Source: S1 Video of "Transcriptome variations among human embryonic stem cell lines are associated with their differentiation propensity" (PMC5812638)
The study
The authors compare gene expression by RNA-Seq in four human embryonic stem cell lines (H7, HUES1, HUES8, HUES9) grown in the same feeder-free medium, and put the lines through neural and cardiac differentiation protocols.

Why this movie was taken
It is the H7 example in a set of four movies, one per line, of cultures taken through the cardiac protocol. Cells on Matrigel-coated plates were treated with CHIR99021 (days 0-2), then IWP2 for 2 days, in RPMI/B27 without insulin, and kept in RPMI/B27 from day 7; cells were collected for analysis at day 15. The exact day of filming is not given. Single panel, 720 by 480 pixels, apparently transmitted light; no fluorescent marker is mentioned and the colour reports no label. No scale bar or clock is visible in the supplied frames, and frame interval and playback speed are not stated. Many of the 944 frames are repeats (about 271 distinct).

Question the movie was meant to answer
What do H7-derived cells look like after the cardiac protocol, and what, if any, movement do they show, where and with what timing?

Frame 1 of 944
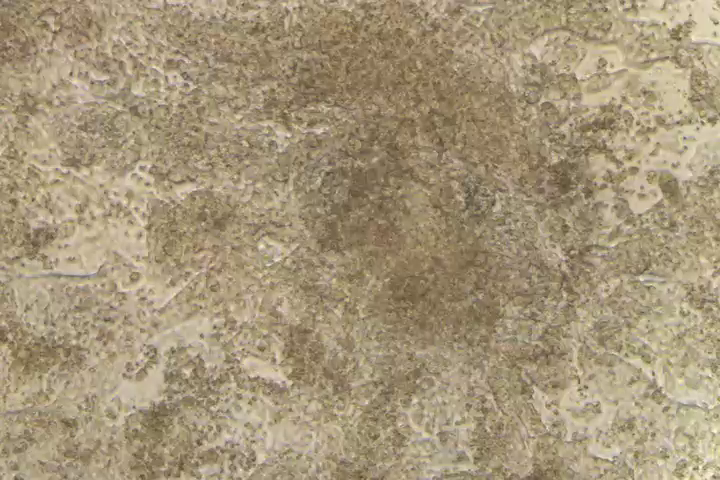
The H7 cells have built a patchy, uneven tissue, in which dense, probably multilayered sheets grade into thinner areas and nearly bare Matrigel. The thickest mass, in mid-field, looks dark because piled cells absorb and scatter more light. Small round bodies scattered over the thin areas are probably dead or detached cells, since this protocol is known to kill many cells, and stretched ridges at the sheet edges suggest tissue under tension.

In other work, CHIR99021 blocks GSK3, so β-catenin accumulates and pushes pluripotent cells into mesoderm; IWP2 then blocks Porcupine, stopping Wnt secretion and letting mesoderm become cardiac progenitors. Cardiomyocytes made this way fire spontaneously: each action potential admits calcium, which releases more from internal stores and makes sarcomeres shorten. Gap junctions pass the excitation on, so a connected patch contracts as one and pulls passive neighbours with it.

The movie tests whether H7 cells reached that state, and whether any beating is local or shared, regular or irregular. This single frame cannot say: without a marker, cardiomyocytes look like fibroblast-like or other mesodermal cells, and a resting sheet looks like a non-contractile one. Repeated shortening and recoil of the same tissue would be the functional evidence.

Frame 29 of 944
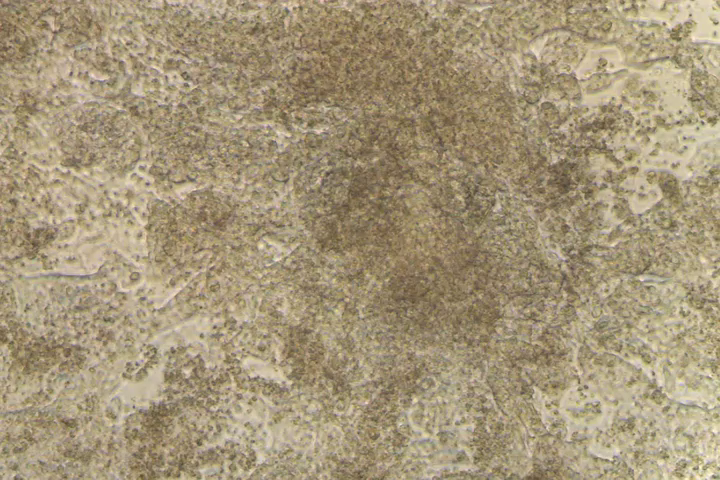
The H7 tissue shows no resolvable contraction over this interval. The stretched ridges, the rounded cell beside the thin area and the borders of the bare Matrigel all keep their positions, and the dense mid-field mass neither shortens nor recoils. The finer cell texture now visible comes from the video sharpening after its first frame, so it does not mean that cells changed shape.

This stillness fits two states. Cardiomyocytes may be resting between spontaneous action potentials, with cytosolic calcium low and sarcomeres relaxed, or this tissue may contain few contractile cells. A beat could also be too weak to move thick, firmly attached tissue visibly, or fall between the sampled moments. Because the real time covered is unknown, a quiet stretch this short cannot separate these, and it sets no beating rate. It does give a resting reference: the ridges and sheet edges are fixed landmarks against which any later pull should show.

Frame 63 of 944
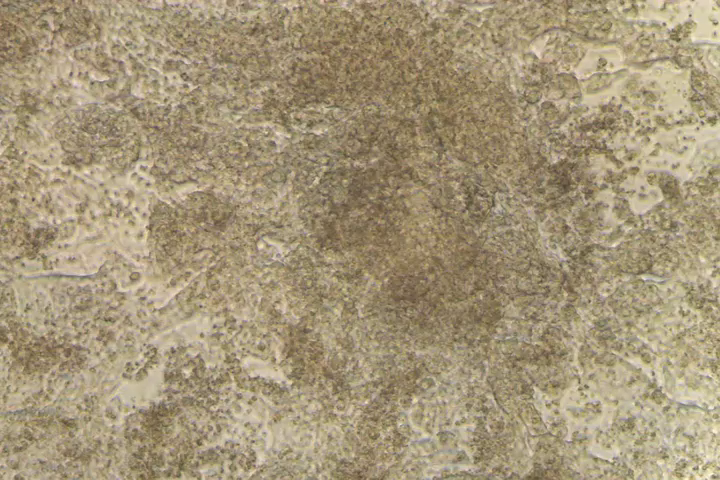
The H7 tissue now contracts, and does so across most of the field at once. After staying still until about frame 51, the thick tissue between the left-hand thin area and the central mass draws inward: the fold beside the dense patch loses its slanting arm and the patch is pulled in with it. A round cluster above the thin area also pulls its surroundings inward, and so does tissue beyond the far side of the central mass, about one sampled frame later. The shifts are tiny, under two pixels, so they are easy to miss by eye outside the fold. Tissue below the patch and much of the bare Matrigel hardly move, so a moving dish is unlikely.

Inward pull toward several separate centres after quiet fits groups of cardiomyocytes firing nearly together and shortening. The near-synchrony suggests electrical coupling through the thick tissue, although tissue can also be dragged along mechanically. The central mass has its two margins pulled apart, so it is probably stretched more than it shortens.

The changed shape persists to the last frame, so recoil has not been seen. Return to the resting shape followed by repetition would support beating.

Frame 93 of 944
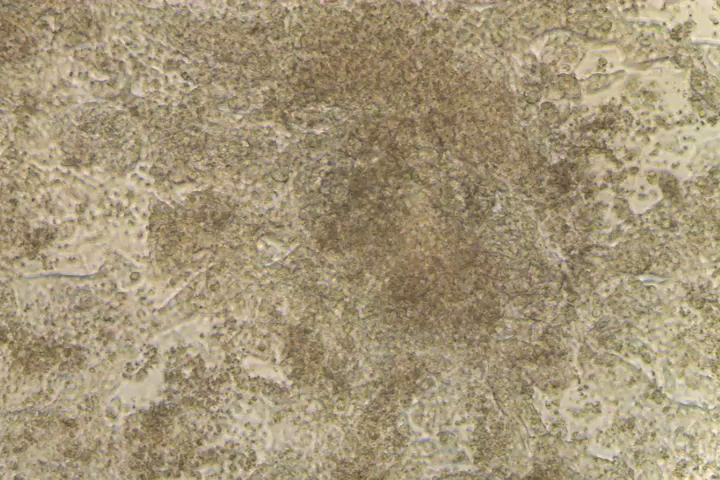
Most of the H7 tissue relaxes, but the dense patch is still held in its contracted shape. The fold between the patch and the central mass stays compact at first, then regains its slanting arm about midway through the interval. The ridges above it, the round cluster and the tissue beyond the central mass recoil at about the same time or slightly earlier, while the bare Matrigel borders stay put. The patch lags, with roughly three quarters of its displacement left at the end. This return weakens slow slippage, which would have left all the tissue displaced, and a focus change should not release one area before another.

The likely cause of recoil is cardiomyocytes clearing calcium from the cytosol, mainly back into internal stores, so that cross-bridges release and the stretched matrix and neighbouring cells pull the tissue back. The late patch may contain cells that relax more slowly, or may be attached so that it springs back more slowly; movement alone cannot choose. A second pull at the same places would show whether the cycle repeats.

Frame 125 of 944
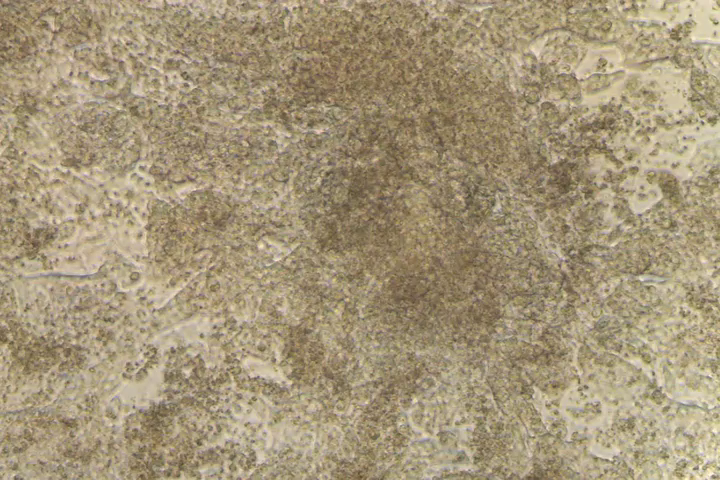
The dense patch in the H7 tissue finally recoils, completing the first contraction cycle, and the tissue then rests. The patch loses most of its remaining displacement between about frames 95 and 107, well after the fold beside it regained its slanting arm. By the end the fold, the ridges above it, the patch and the tissue beyond the central mass are all close to their resting places, and no second contraction has begun. Return everywhere to the earlier shape favours a completed twitch over slow slippage.

The patch stayed shortened for about 45 frames and the fold for about 27, so relaxation is uneven within one connected tissue. In other stem-cell-derived cardiomyocytes, a silent gap is when membrane pacemaker currents and small local calcium releases from internal stores bring the membrane back to threshold [PMC13466060], movement too slight to see here. That is probably happening now, but a tissue that fires only sporadically would look the same. Rhythm remains unknown until the tissue is pulled again.

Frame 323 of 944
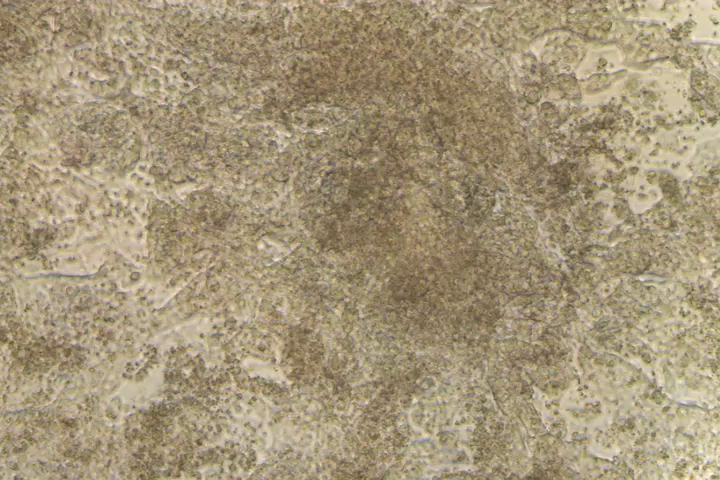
The H7 tissue contracts again at the same places and recoils to the same resting shape, the repetition that was missing. It stays quiet everywhere in the field until about frame 265. Then tissue beyond the far side of the central mass pulls inward first, and about 4 frames later the fold, the dense patch and the round cluster above the thin area follow. The fold regains its slanting arm around frame 295, but the patch holds until about frame 320 and has nearly finished recoiling at the end.

A brief, field-wide pull after a long rest fits spontaneously firing, coupled cardiomyocytes, with calcium release driving shortening and its clearance allowing recoil. The far side led this time, whereas the patch side led in the first beat, so the site that fires first may have changed. Contraction order is an imperfect guide to this: in other cardiomyocyte sheets, contraction began at several sites although excitation spread from one region [PMC7511828].

The onsets lie about 215 frames apart with no smaller beat between. One such gap cannot show whether the rhythm is regular. The unchanged resting shape suggests that matrix and passive neighbours stretch elastically and stay attached.

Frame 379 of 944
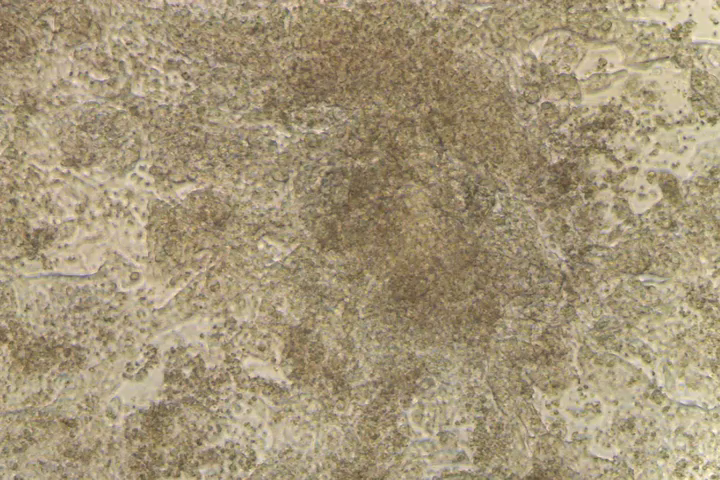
The H7 tissue is at rest and has kept its structure. The dense patch completes the last of its recoil early in the interval, then the fold keeps its slanting arm and the patch, the ridges and the tissue beyond the central mass all hold their positions. No contraction interrupts this rest; only in the final frame do the ridges above the patch make a first, very slight shift.

The tissue has not crept, torn or peeled away after its contractions, which suggests elastic loading: the attached matrix and passive cells are stretched by each pull and return to the same length. For most of the interval the cardiomyocytes are probably in diastole, with calcium low and cross-bridges mostly detached.

This quiet fits a preparation that spends most of its time relaxed, but cannot tell slow regular pacing from sporadic firing. The slight shift at the end may be the start of another pull, which only larger movement of the same tissue would confirm.

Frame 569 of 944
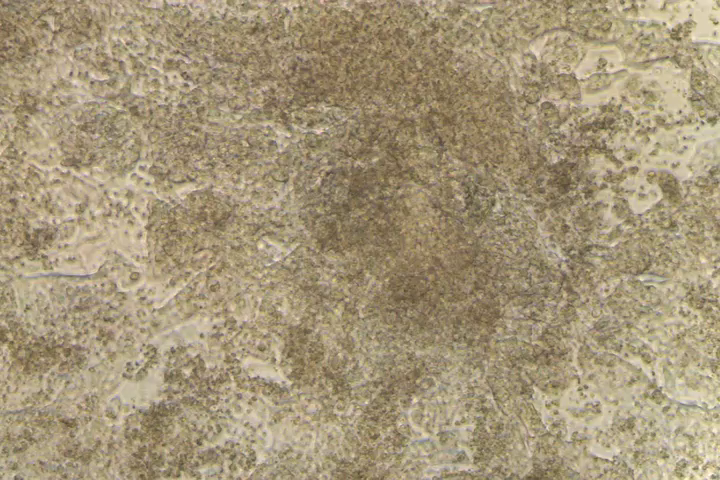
The H7 tissue contracts twice, near frames 381 and 501, and recoils each time to the same resting state. In both beats the fold between the dense patch and the central mass becomes compact, the patch and the round cluster above the thin area draw inward, and tissue beyond the far side of the central mass pulls inward about one sampled frame later. The fold is released first, by about frames 407 and 532; the patch follows about 15-20 frames later. By the end all have returned.

The gaps from the previous beat are about 112 and 120 frames, roughly half the first gap. The beating group therefore fires repeatedly and faster than before, probably because its pacemaker cells now reach threshold sooner or because a beat had been skipped earlier. Since the whole field was silent during the first gap, a local block that kept excitation out of the patch alone does not explain it.

The size and pattern of movement match the earlier beats, so calcium release and clearance are probably still intact. The scattered round bodies have not drifted and no cell has visibly crawled, so remodelling or migration cannot explain these abrupt, reversible pulls.

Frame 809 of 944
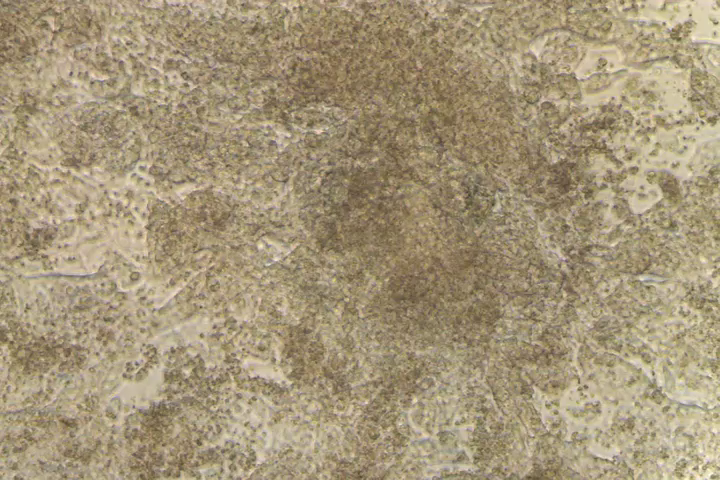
The H7 tissue contracts twice more, near frames 637 and 757, while its overall architecture stays as it was. Each time the fold becomes compact and the dense patch and round cluster above the thin area draw inward, followed about 2-4 frames later by tissue beyond the far side of the central mass. The fold regains its slanting arm by about frames 669 and 787. The patch relaxes later, near frames 685 and 803, and is only finishing its second recoil at the end.

These beats follow their predecessors by about 136 and 120 frames, so firing is now fairly steady, with moderate beat-to-beat variation. Spontaneously beating human embryonic stem cell-derived cardiomyocytes show such variability in other work [PMC6773847]. Recurrence at the same centres suggests stable groups of coupled cardiomyocytes whose attachments withstand repeated loading.

The patch side has usually moved first, so excitation may usually start nearer there, though movement cannot locate the pacemaker. The patch's repeated late recoil makes slower local relaxation or slower elastic return more likely than a chance delay. The middle of the central mass hardly shifts while its margins are pulled outward, as expected of tissue stretched between contracting neighbours.

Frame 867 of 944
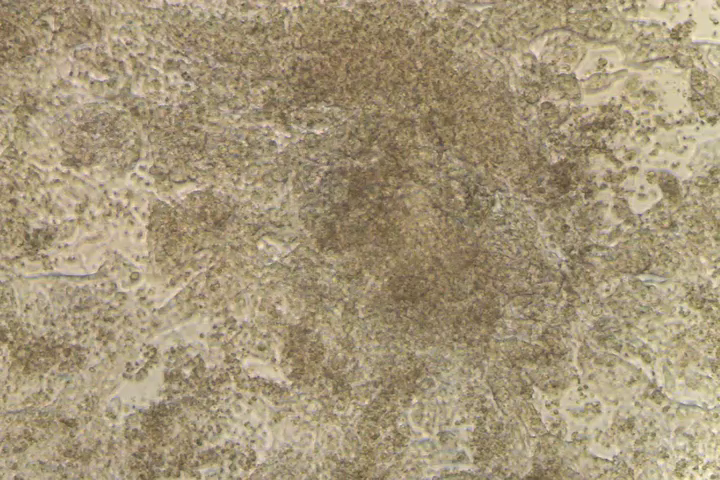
The H7 tissue completes its recoil, rests, and starts to contract again in the last few frames. The dense patch returns to its resting shape early in the interval. The fold then keeps its slanting arm and the rest of the field stays still until about frame 863. From there the ridges above the patch, the fold and the patch shift together, reaching about half of their usual displacement by the end, while tissue beyond the far side of the central mass has barely begun to move.

During the rest the contractile cells were probably in diastole, with calcium held in internal stores and the membrane drifting slowly toward threshold. The complete return to the same shape argues against sustained contracture, in which poor calcium clearance would keep the tissue shortened.

The new onset comes about 110 frames after the last one, within the range of the recent gaps, which supports fairly regular pacing. Movement again starts on the patch side, as expected if excitation usually reaches these cardiomyocytes first.

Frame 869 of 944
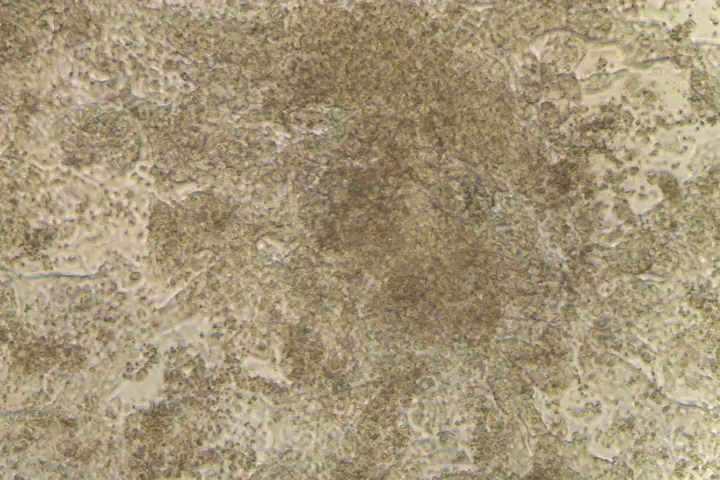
The H7 tissue reaches nearly full contraction. On the patch side, the fold, the dense patch and the ridges go from about half of their usual displacement to nearly all of it, and the fold looks compact with its slanting arm reduced. Tissue beyond the far side of the central mass, which had barely started, now makes most of its inward movement too. The fold and patch move together, so the patch does not lead. The size of this single step may be exaggerated by video encoding, but the direction and places match the earlier beats.

A fast shared shortening after rest fits an action potential spreading through coupled cardiomyocytes and releasing stored calcium almost together. The short lag of the far side could reflect conduction across the thick tissue, or a later mechanical response there.

Pulling at the same separate centres suggests several contractile areas, not one patch dragging everything. Recoil has still to be seen for this beat.

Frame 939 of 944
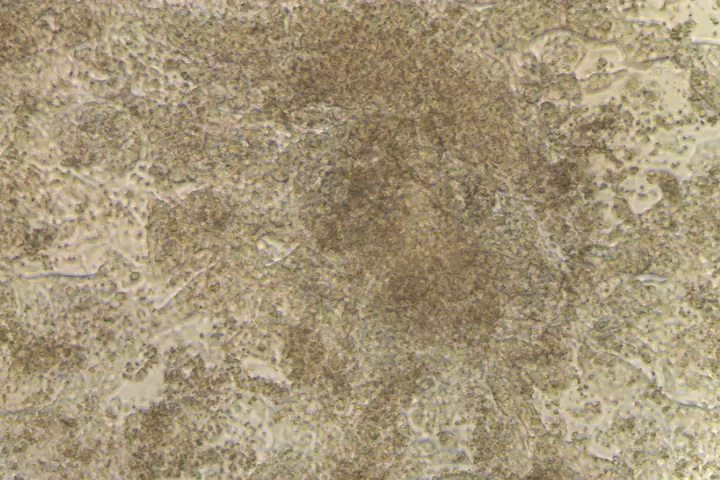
The H7 tissue relaxes, completing another beat. The fold stays compact through about frame 891 and has regained most of its slanting arm by frame 904; tissue beyond the far side of the central mass recoils over the same period. The dense patch again holds longer, losing half of its displacement only near frame 913, and then returns to its resting shape.

This shortened phase followed by recoil fits cardiomyocytes clearing calcium, mainly back into internal stores, so that cross-bridges detach and stretched matrix and passive cells restore the resting shape. The patch has now relaxed after the fold in every beat, so the delay is a stable property of this tissue: slower-relaxing cells, or local attachments that recoil slowly.

Near the movie's end, the functional evidence is seven reversible contractions, shared by several inward-pulling centres across most of the field and separated by longer rests. That supports H7 cells having formed beating, probably coupled, cardiac tissue. After one long early gap the later beats come fairly regularly. The real rate remains unknown, and so does the share of moving tissue that contracts itself.

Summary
H7-derived tissue behaves as a beating, attached sheet in which several areas contract almost together. Cardiomyocytes probably fire spontaneously, release stored calcium and shorten, pulling matrix and passive neighbours that spring back as calcium is cleared.

Seven contractions occur, with the fold beside the dense patch moving near frames 53, 269, 381, 501, 637, 757 and 867. Each time tissue draws inward around three main centres: the fold and patch, a round cluster above the thin area, and tissue beyond the far side of the central mass. More than half of the field shifts measurably, always in the same pattern, though by less than two pixels. The fold stays shortened for about 24-30 frames and the patch for about 42-50.

After a first gap of about 216 frames, the next five are about 110-136, so in later cycles the fold is shortened for roughly a fifth and the patch for well over a third of the time. The tissue returns to the same resting shape without tearing or creeping. Repeated frames make these times approximate.

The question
Largely answered. After the cardiac protocol, H7-derived cells form uneven tissue: a dense, probably multilayered central mass, thinner sheets and nearly bare Matrigel (frame 1). The tissue beats seven times, nearly regularly after one long early pause, as in frames 63, 277, 393, 515, 651, 771 and 885, with rest in frames 215, 479 and 939. Movement is widespread and nearly synchronous, clearest at the fold; tissue below the patch and parts of the bare areas hardly move. This supports functional, probably coupled cardiomyocytes, although no marker identifies them. The movie does not give the rate in real time or the proportion of cardiomyocytes, and movement alone cannot separate contracting cells from those dragged along.

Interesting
1. The first gap is nearly twice the later ones, and the whole field is silent during it. A block around the patch alone cannot explain this; a pacemaker pause, a skipped beat or an edit could. In six beats the patch side moves first, by up to about 4 frames, but after the long gap the far side leads by about 4. The leading site may have changed. Confidence is moderate, since the lead is only one or two distinct pictures and contraction order need not follow excitation order [PMC7511828]. Voltage or calcium imaging with original timestamps would test it.

2. The patch relaxes about 14-26 frames after the fold in all seven beats. Its cells may clear calcium or detach cross-bridges more slowly, or its attachments may recoil slowly. Confidence in the delay is good, in its cause low. Calcium imaging with motion tracking would separate these.

3. The central mass is pulled apart at its margins, by about 1%, while neighbouring areas shorten by up to about 3%. It may be non-contractile, or contract too weakly to resist the pull. Confidence that it is stretched is moderate; it may still hold cardiomyocytes. Calcium imaging across the field, then staining for cardiac troponin T and connexin 43, would distinguish these.

